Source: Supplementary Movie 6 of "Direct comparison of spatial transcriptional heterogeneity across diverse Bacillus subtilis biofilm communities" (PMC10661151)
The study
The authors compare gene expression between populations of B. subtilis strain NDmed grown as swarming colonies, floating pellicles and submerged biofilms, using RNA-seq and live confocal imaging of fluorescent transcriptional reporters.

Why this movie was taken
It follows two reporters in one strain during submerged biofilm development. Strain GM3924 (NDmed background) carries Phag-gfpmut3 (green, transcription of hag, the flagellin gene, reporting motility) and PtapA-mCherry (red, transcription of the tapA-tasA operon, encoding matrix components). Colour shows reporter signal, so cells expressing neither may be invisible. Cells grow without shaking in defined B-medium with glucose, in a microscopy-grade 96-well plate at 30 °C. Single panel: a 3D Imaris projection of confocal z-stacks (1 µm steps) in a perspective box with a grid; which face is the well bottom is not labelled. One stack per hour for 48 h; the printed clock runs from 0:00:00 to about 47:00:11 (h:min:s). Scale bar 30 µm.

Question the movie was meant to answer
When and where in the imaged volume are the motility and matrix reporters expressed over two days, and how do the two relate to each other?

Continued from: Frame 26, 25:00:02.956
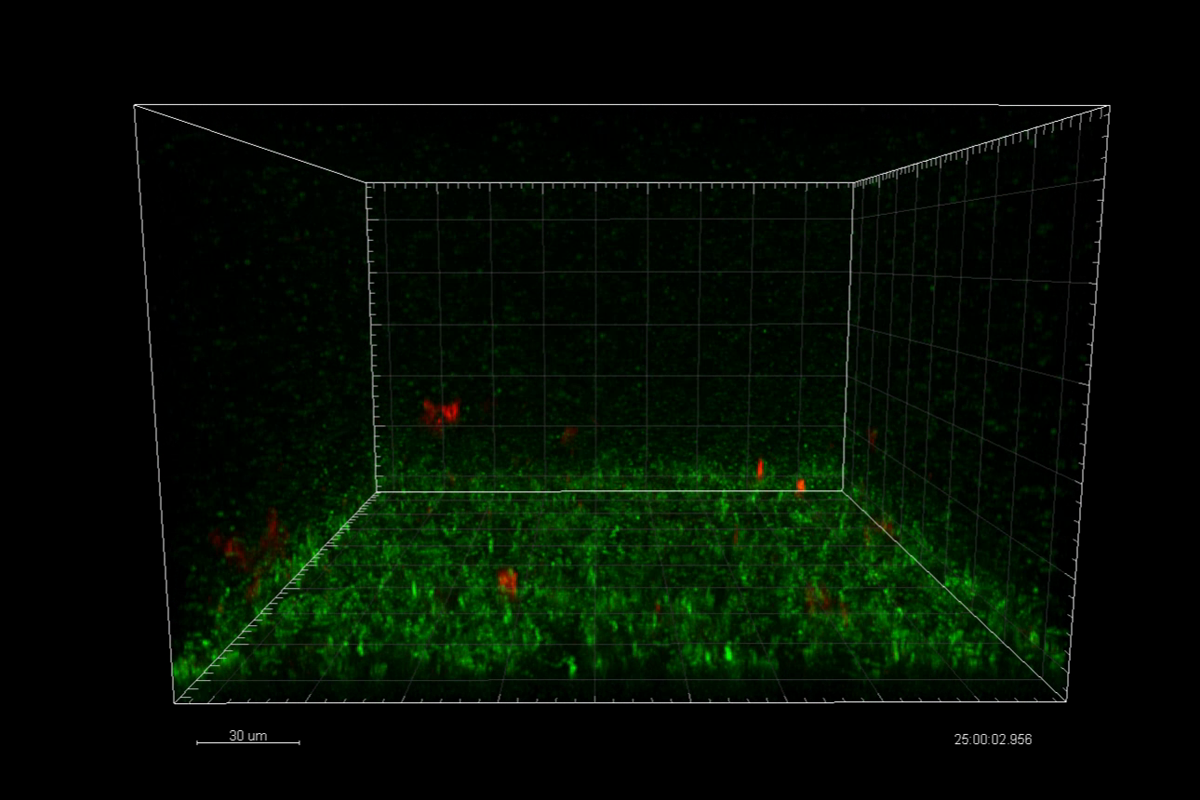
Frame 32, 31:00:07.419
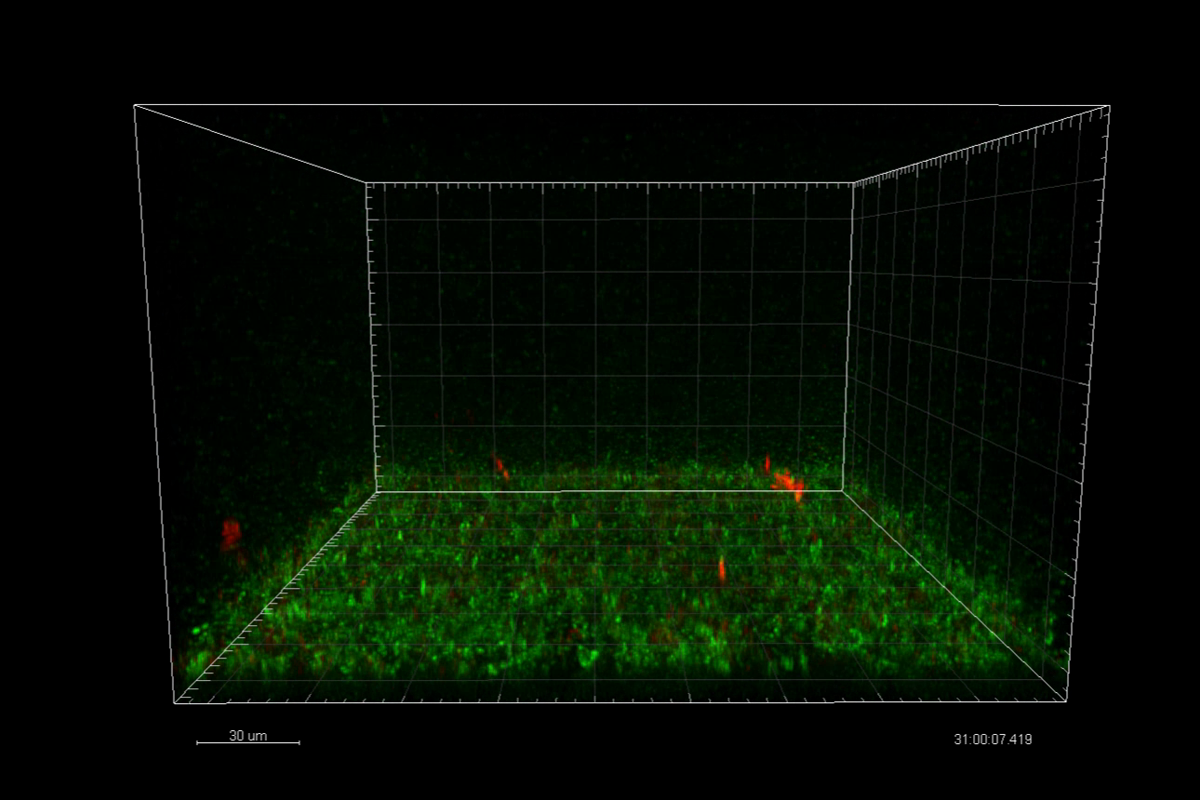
Matrix gene expression is now probably starting within the basal layer itself, not only arriving with drifting chains. From about 28 h, a faint tapA signal builds among the hag-expressing cells, and by 31 h it is scattered as dim flecks across much of the base. Its gradual, widespread rise fits many resident cells switching on tapA weakly, perhaps as nutrients fall: in other work, slower growth raises Spo0A activity, which induces SinI (PMC10134886). Slower growth would also let mCherry accumulate from low transcription, while debris from faded chains or autofluorescence could contribute. Basal hag signal does not fall in exchange; it also creeps up by about a tenth from 25 to 31 h, so across the layer the two reporters rise together. The projection cannot show whether single cells express both.

Bright chains still arrive and fade: the suspended cluster dims almost in place by 30 h, and the chain that appeared at the back at 26 h thins to a slender remnant. A small piece further along the back persists, and a new bright cluster lands beside it by 31 h. Suspended hag-expressing cells have dimmed further, leaving motility reporter concentrated at the base.

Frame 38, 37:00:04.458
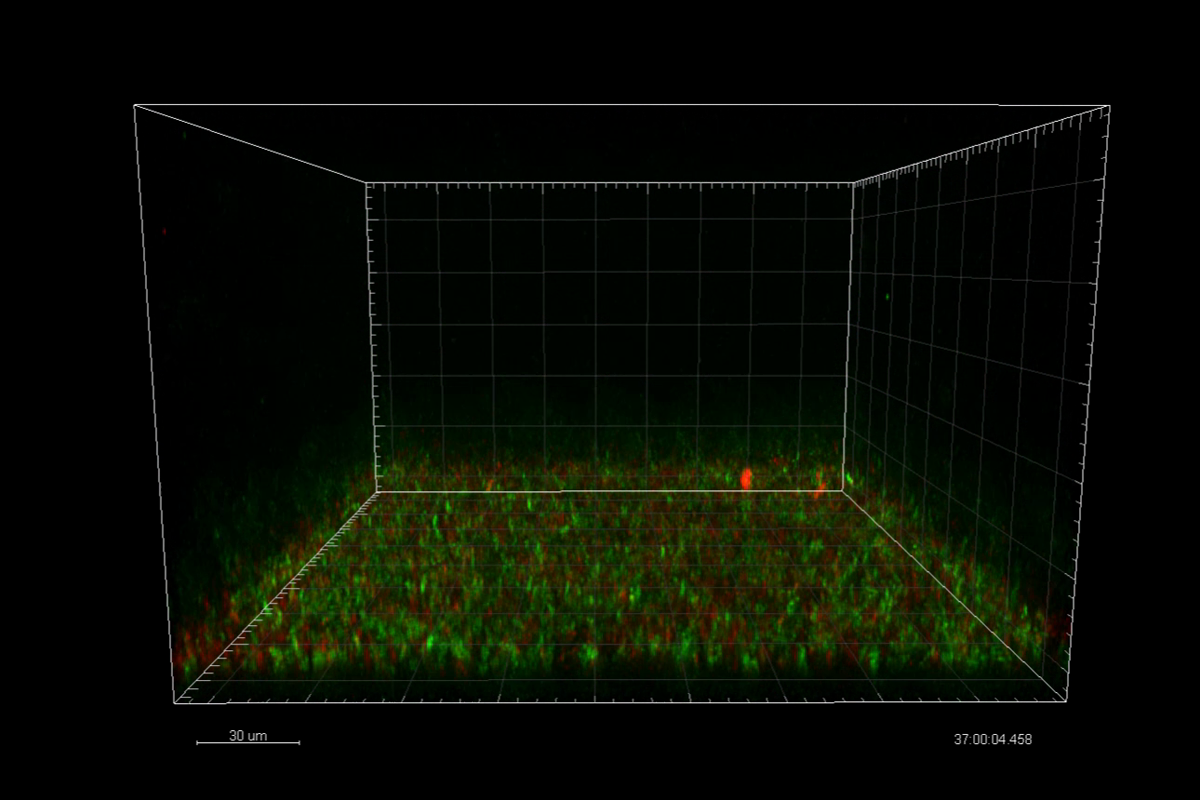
The basal layer is now turning into a mixed community in which resident cells transcribe tapA widely, with hag still expressed among them. From 31 to 37 h, dim tapA flecks multiply until they are interspersed with hag-positive cells across the whole base, most clearly in the last hour. Few bright chains arrive meanwhile, so debris from them can hardly explain the rise, and my view that tapA is induced in place is strengthened. Rising autofluorescence remains possible.

Hag signal at the base holds steady until about 35 h, then drops by a fifth within two hours and becomes patchier. The tapA rise therefore began without hag loss, and only its latest part fits cells relieving SinR repression of tapA and shutting off hag; stable GFP could delay the visible loss. Scattering or bleaching could contribute, although bleaching should not start so late. Cells expressing both cannot be excluded. Distinct hag-positive points in the liquid have disappeared, leaving a faint haze just above the base, perhaps dim cells or scattered light.

Isolated chains still fade: the front one is lost within three hours, and one arriving at 32 h within about two. The back-right cluster shrinks but persists, and a compact bright clump appears near it only at 37 h.

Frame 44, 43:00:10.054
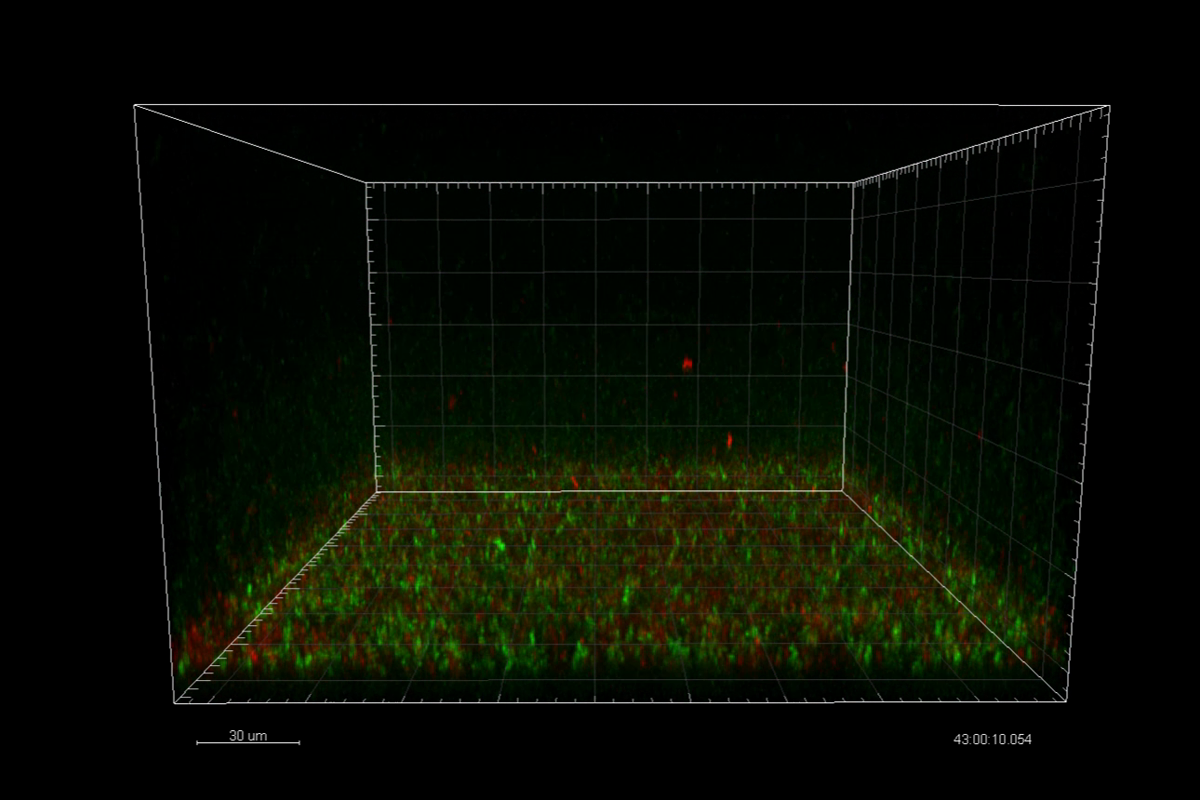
The basal community is settling into coexistence: resident cells still transcribe tapA among hag-expressing neighbours. The spread of weak tapA expression has levelled off, its signal fluctuating around the 37 h level after a brief high near 40 h. The earlier decline in basal hag signal continues, but much more slowly, by about a tenth over six hours, with fewer strongly hag-positive spots. Mixed spots remain unresolved.

More change occurs above the base. From about 38 to 42 h, a faint hag haze spreads upward from the layer, and from 41 h small tapA-positive pieces also dot the liquid, probably cells and chain fragments leaving this layer or drifting in, although some of the haze could be scattered light. One suspended tapA-positive piece stays almost in place from 39 to 43 h, so it is probably held by matrix or by cells expressing neither reporter; the dark volume need not be empty.

The compact clump at the back shifts slightly and becomes a bright arch by 41 h, perhaps by chain growth and buckling, or by capturing another chain. It vanishes after 42 h without first dimming, which favours detachment, leaving a small companion. The older back-right cluster was lost by 39 h.

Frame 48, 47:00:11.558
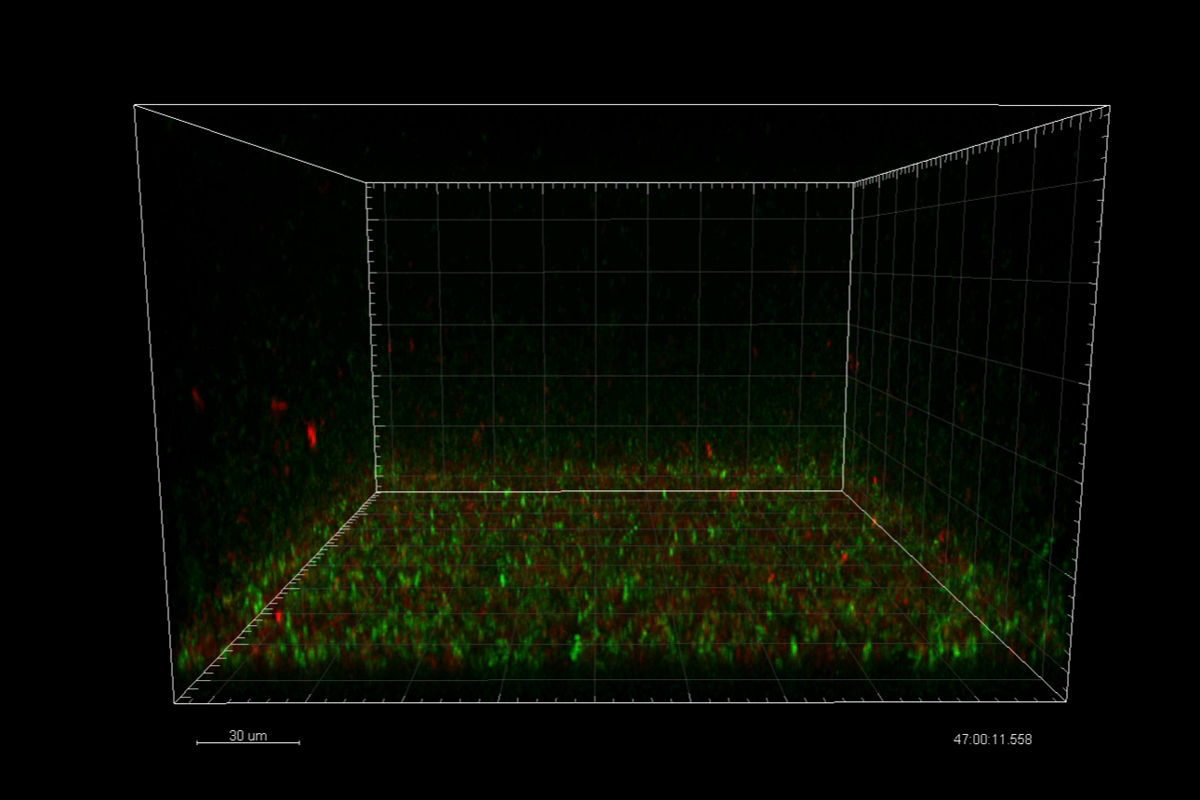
The basal community ends the movie as a persistent mixture: weak tapA expression stays interspersed with hag-expressing cells from 43 to 47 h, but both signals drift down together by about a tenth to a sixth, with no gain by either programme at the other's expense. Falling transcription, cell loss or bleaching could all lower both. A small hag-positive group at the front keeps its place from 44 to 47 h, so its cells are probably held in the layer; there, hag transcription need not mean swimming. A tapA-rich patch at the front left has weakened by 47 h, a local change.

Above the base, faint hag signal persists, and small tapA-positive pieces occupy new positions almost every hour, as expected for drifting or shed chains. The piece I thought was held shifts slightly by 44 h and is gone by 45 h, so any tether was temporary. Bright basal pieces also come and go within about an hour, without rebuilding the early mat.

Over two days, then, tapA expression moved from bright, mobile chains to dim, widespread basal cells, while hag expression came to concentrate in that same layer. Whether single cells express both remains unresolved.

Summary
In *B. subtilis*, SigD drives hag in motile cells, while relief of SinR repression turns on tapA for matrix-producing chains (known from other work). The community was already split at 0 h: scattered hag-expressing single cells in the liquid, and bright tapA-expressing clumps mostly near the presumed well bottom. Those clumps spread into a mat by 3 h, as hag-expressing cells almost vanished from the liquid. Hag-expressing cells returned at 4 h and filled the volume by 5 h, while the mat's tapA signal fell, mainly from 3 to 4 h and 5 to 6 h. From 6 to 13 h, the remaining chains gathered, broke and drifted while total tapA signal declined; by 18 h few remained. Hag signal in the liquid dimmed steadily after 6 h and became concentrated in a basal layer. From about 19 to 32 h, bright chains arrived and often faded within hours, probably through reduced transcription plus cell loss, dilution or bleaching. Weak tapA signal rose across the basal layer from about 28 h and was widespread by 37 h. Basal hag held or rose slightly until 35 h, fell by a fifth by 37 h, then declined slowly; both signals coexisted until 47 h.

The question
The movie answers partly. When and where reporter signal appears is fairly clear: early tapA in bright basal clumps (0–3 h), hag throughout the liquid (5–6 h), hag concentrated at the base (by 18–22 h), then weak tapA interspersed with hag there (37–47 h). Their relation is less clear. Bright chains carry little hag signal, and tapA receded as hag expanded (3–6 h), suggesting opposed programmes; other work also finds motile and matrix-producing cells distinct in biofilms (PMC10469600). Yet across the basal layer both signals rose together from about 28 to 34 h, and hag fell only later, so late tapA induction does not simply replace hag at once. Mixed spots could be co-expression, leftover stable reporter or overlap in projection. Hourly stacks cannot show swimming or lineages, one volume cannot represent the well, and non-expressing cells are invisible.

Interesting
First, hag-expressing cells nearly disappear by 3 h, then surge by 5 h. The study's companion movie of NDmed cells with GFP not driven by hag shows a similar low (at 4 h) and surge (at 5 h), so I think this is mainly a change in the number of free cells; synchronized SigD activation is a lesser possibility. Whether the new cells come from the base or from outside is open. Imaging every few minutes with a constitutive marker beside the hag reporter, across several fields, would separate release, immigration and induction.

Second, bright chains fade almost in place without lengthening (14–17 h, 20–25 h), often losing about half their signal each hour. I am fairly sure of the fading, but not whether cells stop transcribing tapA, separate, lyse or bleach. Propidium iodide in the companion movie makes lysis plausible, but it was not combined with this reporter. Unilluminated control fields, a dead-cell stain in this strain, an unstable tapA reporter and autolysin mutants could distinguish these.

Third, late basal cells keep hag signal within a layer where one group stayed put for three hours. They could be held by matrix, have a braked flagellar motor, or retain old GFP; I have moderate confidence in retention, low in mechanism. Flagellar staining, fast cell tracking, an unstable hag reporter and *epsE* or *tasA* mutants would test this.

